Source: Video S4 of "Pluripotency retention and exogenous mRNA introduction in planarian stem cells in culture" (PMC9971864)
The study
The authors look for conditions in which neoblasts, the adult stem cells of the freshwater flatworm Schmidtea mediterranea, can be isolated by flow cytometry, kept in culture, transplanted and given foreign mRNA.

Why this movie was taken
It belongs to the part testing a sorting method in which dissociated planarian cells are stained with SiR-DNA (a far-red live DNA dye) and CellTracker Green (a cytoplasmic dye); the sorted cells are called SiRNeoblasts. This file is a single grey bright-field panel of a few such cells in a small cropped field; no fluorescence channel is shown, so DNA and cell identity are not marked by colour. The medium used for this movie is not stated. The methods describe time-lapse of cultured cells with a 20x phase objective, several positions at 5 min intervals for 24-48 h; whether this exact interval applies here is not stated, and no clock is printed. A white scale bar is present, but its length is not given for this file.

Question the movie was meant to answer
How do individual sorted cells behave over time in culture (shape, size, movement, contacts, division or death)?

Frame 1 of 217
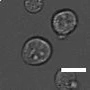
Planarian neoblasts are the worm's only dividing somatic cells, and their division and differentiation normally replace every tissue. They are small, with a large nucleus and scant cytoplasm, and they normally lie in the mesenchyme among muscle, gut and other cells that supply position and survival cues. Dissociation and sorting strip those cues away. The movie therefore asks whether single cells chosen by DNA and cytoplasmic dye can keep their membrane, cortex and metabolism working, and whether they move, touch, divide or die.

At the start the cells are separate and mostly rounded, as expected when cortical tension dominates and adhesion is weak. The two complete cells have continuous, high-contrast edges, so their membranes are probably intact. The larger one holds a few compact refractile bodies, perhaps lipid droplets or vacuoles. Its neighbour is more evenly granular and carries a small knob on its margin, which could be a bleb, a short protrusion or stuck debris. A third cell, partly hidden by the scale bar, has a faint outline and a large refractile body at its edge; it may be flatter or out of focus. A fourth only just enters the field edge. Bright-field does not show their nuclei, but the companion SiR-DNA recording of this field shows DNA in all four. No cell shows a division furrow, and one frame cannot confirm neoblast identity.

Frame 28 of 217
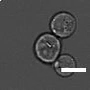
The cells are alive mechanically: the actomyosin cortex is probably contracting unevenly and reshaping them while they drift or crawl into contact. The large central cell goes from rounded to angular, then to a blunt wedge, and back to a near-oval without forming a furrow. The lower cell deforms even more, briefly stretching into a teardrop that points toward the central cell and rounding up by the next frame. Such reversible changes argue against dead cells, and nothing here suggests division. The central cell touches the lower cell, appears to loosen from it, then touches it again. It almost meets the upper cell, parts from it for a few frames, and only then makes a contact that persists. Contacts stay narrow and the cells keep their curvature, so adhesion is probably weak relative to cortical tension; passive drift may also have brought them together.

The lower cell carries a pale rounded body that appears on one side, then another, and at times is out of view. It could be a bleb that keeps re-forming, or an attached vesicle carried around as the cell rolls. The upper cell's marginal knob also comes and goes. The refractile bodies change position within the central cell, and one now looks rod-like, perhaps an inclusion turning. The lower cell is now round and clearly outlined, so its earlier faintness was probably focus or flattening, not poor health.

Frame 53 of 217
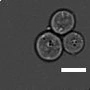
The three cells compact into a triangular cluster: the lower cell stays against the central cell, slides or rolls around its margin, and meets the upper cell about two-thirds of the way through. Each cell now touches both others, and the arrangement then holds. Uniform drift cannot explain this rearrangement; weak adhesion that draws contacts together, cortical activity, or both probably do, although local flow could help. The cells stay nearly round, so cortical tension still limits spreading along the contacts.

Their cortex remains active. The upper cell briefly tapers to a blunt point near its contact and rounds up again. The pale rounded body beside the lower cell sits at its junction with the central cell, drops from view for about ten frames while the lower cell travels, then shows again at the same junction once the cluster has formed. It is more likely one attached body hidden as the cells roll than a bleb that retracted, though a new bleb is possible. A second, smaller body appears beside the upper cell's contact with the central cell and stays. The central cell's rod-like inclusion shortens, shifts to the margin and is then lost from view, probably by turning or leaving focus. Dark granules keep rearranging in all three cells. None divides or lyses.

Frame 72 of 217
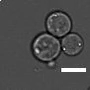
The three cells hold their triangular cluster, so weak adhesion is outlasting their continued cortical movements. The upper cell again tapers into the cleft between its neighbours, then rounds up; the central cell briefly becomes angular. No cell divides, lyses or steadily swells.

Inclusions look dark mid-cell and bright near the rim: the central cell's cluster leaves the middle and a large bright body appears at the margin away from its neighbours, while the lower cell's dark trio gives way to marginal spots. Probably these are droplets or vacuoles travelling around a thin peripheral cytoplasm, changing contrast with focal height. A large nucleus would confine them this way, and the companion SiR-DNA recording shows DNA filling most of each cell's width; cell rolling could also contribute.

The pale rounded body at the junction of central and lower cells persists, moving along the central cell's outer margin as the inclusions there initially shift the opposite way. Simple cell rotation cannot explain both; a travelling bleb or a loosely attached vesicle could. It carries no visible SiR-DNA signal, so it is not a small nucleated cell.

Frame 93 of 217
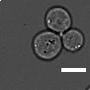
The central cell is probably entering mitosis inside a cluster that otherwise holds. Its large marginal body shifts along the rim, then gives way to separate dark granules that spread and regroup over the cell's middle. In the companion SiR-DNA recording its DNA is smooth for most of this interval, then turns clumped and irregular over the last five or so frames, as condensing chromosomes would, while the neighbours' nuclei stay bright and compact. Loss of the nuclear boundary could let inclusions enter the cell centre, but granules also crossed mid-cell earlier, above or below the nucleus, so bright-field alone would not have shown mitosis.

The cell still changes shape: it draws into a blunt point toward the upper cell, then rounds up within a few frames, probably through a brief imbalance in cortical tension. Contacts remain narrow, and no cell has divided, lysed or visibly swollen. The lower cell's inclusions again look dark mid-cell and bright at the rim, supporting the focal-height reading.

The pale body retraces its path around the central cell to the junction with the lower cell, and a similar, smaller body ends in the three-cell cleft. If it is the same one, a travelling bleb or a vesicle tethered to moving cortex remains plausible.

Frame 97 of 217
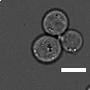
The central cell is now in early mitosis, still round and before chromosome separation. The companion SiR-DNA recording shows its DNA as one clumped, irregular mass without an intact round nucleus. In bright-field it shows only dark granules regrouping near the middle, while others off to one side become two and then fade as bright spots appear on the nearby rim. Those granules are not the chromosomes: they keep their compact dark form while the DNA is spread around them.

The three cells keep their cluster without spreading along the contacts. In the lower cell, a pair of bright marginal bodies slides steadily along the outer rim, away from the upper cell. A new pale patch at its edge beside the three-cell cleft stays in place from its appearance onward, so the whole cell is probably not turning rigidly. Cytoplasmic movement around a large nucleus would fit, though these bodies could also lie at different depths.

The pale body in the cleft is still there. The new patch next to it could be a second bleb, part of the first, or a droplet just inside the lower cell. The upper cell briefly shows a smooth region bounded by a faint arc, possibly its nucleus. No cell has yet divided or lysed.

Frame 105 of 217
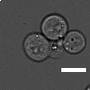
The central cell divides. It lengthens from round to oval to a smooth capsule, then a notch forms and separates a large rounded lobe from a smaller, fainter one, about four frames after lengthening begins. Elongation before furrowing is what anaphase followed by actomyosin ring constriction produces, and the companion SiR-DNA recording confirms it: one clumped DNA mass splits in two as the cell becomes oval, the two masses move to opposite ends of the capsule, and when the furrow closes each lobe holds one. They end about one parental cell width apart. This is true anaphase and ingressing cytokinesis, although bright-field cannot show whether the last bridge has been cut.

The partition is unequal. The small lobe is much narrower, and the main dark granule cluster ends in it, next to the lower cell, while other inclusions lie in the large lobe. Its DNA signal is about two-thirds of the large lobe's, but one focal plane cannot show whether chromosome content really differs. The small lobe's weak outline probably means that it is thin or at another depth, so its true size is uncertain.

The neighbours stay intact, and the upper cell settles toward the new cleft. The pale body persists beside the small lobe and carries no visible DNA signal.

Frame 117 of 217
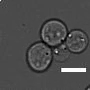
The two daughters have parted in outline but may still be joined. The large daughter soon has a continuous, sharp edge of its own where it faces the small one, and they do not merge again. In the companion SiR-DNA recording, however, a faint thread of DNA signal spans the gap between the two masses for most of this interval. A chromatin bridge or lagging chromosome drawn through the midbody would look like this and could delay abscission; out-of-focus signal is less likely, since the thread follows the axis of separation.

The small daughter stays pale, thin-edged and wedged beside the lower cell, while its refractile inclusions regroup and end with one dominant bright body. Its weak contrast does not mean that it is an empty fragment: it keeps its own DNA mass, whose signal holds steady. A thin shape or a different depth could explain the paleness.

The large daughter's cortex remains active: it narrows toward the upper cell, rounds up, then becomes oval while shifting along that contact. Its DNA lies as a crescent on the side away from the small daughter, as expected of chromosomes just pulled to a spindle pole. The upper cell develops a dark notch facing the cleft. The upper and lower cells otherwise stay rounded and intact, with inclusions still rearranging.

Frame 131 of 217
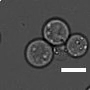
The large daughter returns to an interphase-like state. It relaxes from oval to round almost at once and stays round, nearly as wide as its parent, so its membrane and contractile cortex work normally after division. In the companion SiR-DNA recording its DNA crescent broadens into a smoother, rounder nucleus, as decondensing chromosomes would, and the faint thread toward the small daughter disappears soon after the interval begins, so the chromatin link has probably been resolved. Its inclusions keep relocating, as do those of the upper and lower cells. The lower cell also settles along the small daughter's flank, away from the upper cell, without breaking up the cluster.

The small daughter's single bright body soon resolves into two or three small ones, which then barely move and stay on the side facing the large daughter. Its thin outer edge is faint and hard to follow, but it retains its DNA. Little internal movement could mean sparse cytoplasm around the nucleus, a thin shape that confines organelles, or a daughter in poor condition; bright-field does not separate these.

The upper cell keeps a small dark notch facing the cleft while its other granules rearrange, so this may be an attachment point or a trapped vesicle. No further division or lysis occurs.

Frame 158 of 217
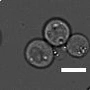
The three strongly outlined cells keep their cluster and rounded shape, so weak adhesion and cortical tension stay roughly balanced while transport continues inside. In the large daughter, one bright body stays near the small daughter as the other moves toward the upper cell and ends on the opposite side. Rigid rolling would carry both, so cytoplasmic movement probably contributes. A smooth oval region between them fits the nucleus that the companion SiR-DNA recording shows in mid-cell. The lower cell's granules gather away from the upper cell, and its dark border fades and returns more than once as it shifts slightly, without loss of shape.

The upper cell's notch stays at the cleft while other inclusions move along its rim, and it comes to look like a dark, arc-bounded pocket inside the margin. That favours an anchored vacuole or a membrane infolding; no engulfment is visible.

The small daughter's outline fades further and its small bodies barely shift. Its DNA signal declines no faster than its neighbours', which all dim together, so nothing shows it breaking down; it is quiet rather than demonstrably dying. The cleft's pale body lasts until late, then only a compact bright spot is seen nearby; collapse or refocusing could explain this. No cell visibly divides or lyses.

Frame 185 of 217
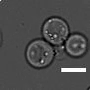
The three strongly outlined cells keep their loose cluster and rounded shape, so membranes and cortex still hold while transport inside continues. In the upper cell, granules disperse from the side away from the cleft, appear around the rim, and end mostly beside the large daughter. The lower cell's granules reappear near the cleft, then give way to a rod-like body and finally to two diffuse ones. Cytoplasmic movement probably drives this, although turning and depth changes blur individual paths.

The upper cell's dark pocket stays beside the cleft as its inclusions travel, which argues against whole-cell rolling. It finally looks continuous with the gap toward the lower cell, and the bright rim is interrupted there. This favours a membrane infolding or attachment notch over a closed vacuole, but an opening is not resolved.

By contrast, the small daughter's bodies turn from bright to dark almost in place, probably through focus, and its thin outline remains. It still holds a compact DNA mass in the companion SiR-DNA recording, so it persists as a small nucleated cell with little visible organelle movement, not as an empty remnant. The compact cleft spot also persists. No cell visibly divides or lyses.

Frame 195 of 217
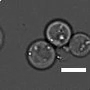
The cluster stays intact through most of the interval while its cells keep moving their contents, then late on it shifts abruptly. The upper cell carries inclusions along the rim facing the large daughter, lines several up, then regroups them, as peripheral cytoplasm moving around a nucleus probably would. The upper and lower cells then move most, the large daughter less, and a separate cell nearby goes the same way. A small speck fixed in the field barely moves, so local flow in the medium or a jostling of the cluster explains this better than a stage shift; crawling is unlikely to move them together so fast. Contacts survive it, although the upper and lower cells seem to touch less closely.

As the lower cell swings outward it looks paler and slightly wider, its dark border thins, and its granules lie toward its outer side. A change in tilt or height within the cluster would do this without swelling.

The upper cell's notch fades and ends as a continuous rim with a blunt point toward the cleft. That further favours a reversible infolding or attachment site, though turning could hide it.

The small daughter's bodies stay put until the shift, then bright spots lie farther from the upper cell and its outline is lost. Its DNA mass is still present in the companion SiR-DNA recording, so it has moved or left focus rather than collapsed. No cell visibly divides or lyses.

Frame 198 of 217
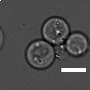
The cluster springs back. The upper cell and the lower cell return close to the places they held before the recent shift, while the large daughter barely moves. The lower cell regains its dark, continuous border and rounder look as it comes back toward the large daughter, so its brief paleness was tied to its position or height and not to injury. A separate cell nearby does not return, so weak contacts that pull the cells back explain this better than a shared drift.

The upper cell's cortex relaxes and then folds again where it faces its neighbours. Its blunt point rounds off, then a dark pocket appears just inside the rim beside the lower cell and ends as a notch at the margin. This recurrence fits a reversible infolding or attachment site, although turning could have hidden and re-exposed it.

Inclusions still travel: the large daughter loses its bright outer-rim body and gains granules elsewhere, while the lower cell's bodies gather at one edge, leaving a smooth centre that fits its nucleus.

The small daughter's faint arc is visible again, so its earlier loss was probably focus. The elongated body in the cleft becomes compact, perhaps by rounding or turning. No cell visibly divides or lyses.

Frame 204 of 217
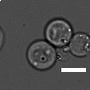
The lower cell, the smallest of the three strongly outlined cells, again turns paler between two frames while staying intact. Its outer rim first becomes knobbly as granules gather there, then it swings outward, its dark border thins, and bright granules lie on the side away from its neighbours. The same look came with the earlier outward shift and reversed within a few frames, and its width changes only by about one twentieth. Its DNA signal in the companion SiR-DNA recording does not change as it pales, so membrane failure or marked swelling is unlikely. A new tilt or height as it rolls outward, with some flattening, fits better; focus of the whole field does not, because the neighbours keep their strong edges.

At the same moment the cleft's round body is replaced by a short rod abutting this cell, as it was in the earlier shift. The cleft probably rearranges with the cell and turns or stretches the body, so extrusion is not needed.

The upper cell's notch gives way to a dark pocket inside a continuous rim, after a dark granule had neared that margin, so the two may be confused. Inclusions keep moving there and in the large daughter, which still looks healthy. The small daughter's bodies barely shift.

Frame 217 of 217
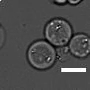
The lower cell regains its firm outline, as it did after the earlier shift. It stays pale and uniform at first, then recovers a dark, continuous border and a rounder profile. Its granules keep moving, from the side away from its neighbours to the lower rim and back, ending spread around the margin. A temporary change of tilt, height or flattening during movement within the cluster probably explains the pale phase; reversible swelling is possible but would have to be slight.

The upper cell's inclusions gather away from the cleft while its dark pocket fades and returns inside a continuous rim, now favouring an internal vacuole or granule over an open infolding. The large daughter's inclusions also travel. The cleft's body rounds up, then becomes faint and elongated.

Two touching cells arrive at the field edge; their origin is unseen. The movie ends with four nucleated cells in the cluster: the upper and lower cells, the large daughter, and the pale small daughter wedged between them. The companion SiR-DNA recording still shows separate DNA in both daughters, so both products of the division have persisted for more than a hundred frames. The small one's bodies hardly move, so survival in the sense of an intact nucleus is clear, but its activity is not.

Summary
Neoblasts normally sit in mesenchyme that supplies survival and position cues; here sorted cells must keep membrane, cortex, transport and cell cycle working without it. With no clock, times are frames (about 18 h if the interval was 5 min, which is unconfirmed). The cells start separate and rounded (frame 1), make contact by frame 28 and form a triangular cluster by frame 53. Narrow contacts suggest weak adhesion opposed by cortical tension. Inclusions move around large nuclei. From about frame 89 the central cell's DNA, seen in the companion SiR-DNA recording of this field, becomes clumped. It elongates from frame 100, its DNA separates at 101, and a furrow parts a large daughter from a small pale one by 104–105. A faint DNA thread joins them until about 118. The large daughter rounds up and its nucleus smooths (131); the small one keeps its nucleus but its inclusions hardly move (131–217). The cluster shifts near 194–195 and returns by 198. The lower cell turns pale during outward shifts (194–196, 202–206) and recovers each time. Four nucleated cells remain in the cluster at the end.

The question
The movie answers it well for these few cells. They survive, stay mostly round, deform reversibly, rearrange and hold contacts (frames 28, 53, 93, 195, 217). One divides: bright-field shows elongation and a furrow (100–105), and the companion recording shows chromosome separation, with DNA in both products to the end. The division is visibly unequal in size. Crawling is not separated from drift, focus limits size measurement, and no cell visibly lyses. Bright-field alone could not have shown condensation or that the pale daughter has a nucleus. Neoblast identity and daughter fate cannot be judged, and so few cells cannot give rates.

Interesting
1. The division yields one daughter nearly as wide as the parent (radius about 97%) and one small, pale daughter (93, 105, 131). Neoblast divisions elsewhere can give two neoblasts, two post-mitotic cells or one of each [PMC12286600], so unequal size might accompany unequal fate; spindle displacement by neighbours, or a small daughter lying at another depth, could also explain it. Division is certain, unequal size fairly certain, fate unknown. Test with z-stacks and smedwi-1 staining of both daughters.

2. The small daughter keeps its DNA, which dims no faster than its neighbours' DNA, yet its inclusions barely move (131–185), and a DNA thread linked the pair earlier (106–118). A chromatin bridge may have harmed it, or it may simply have little cytoplasm in which to move organelles. The quietness is moderately certain, its cause is not. Test with membrane, tubulin and viability dyes, and see whether threads depend on DNA dye or light dose.

3. The upper cell repeatedly shows a notch or dark pocket toward the cleft, first seen soon after the division (112–217). It could be an adhesion site, uptake of material from the cleft or an internal vacuole. The feature is real, but confidence in any one explanation is low. Test with membrane dye, extracellular dextran and labelled fragments.

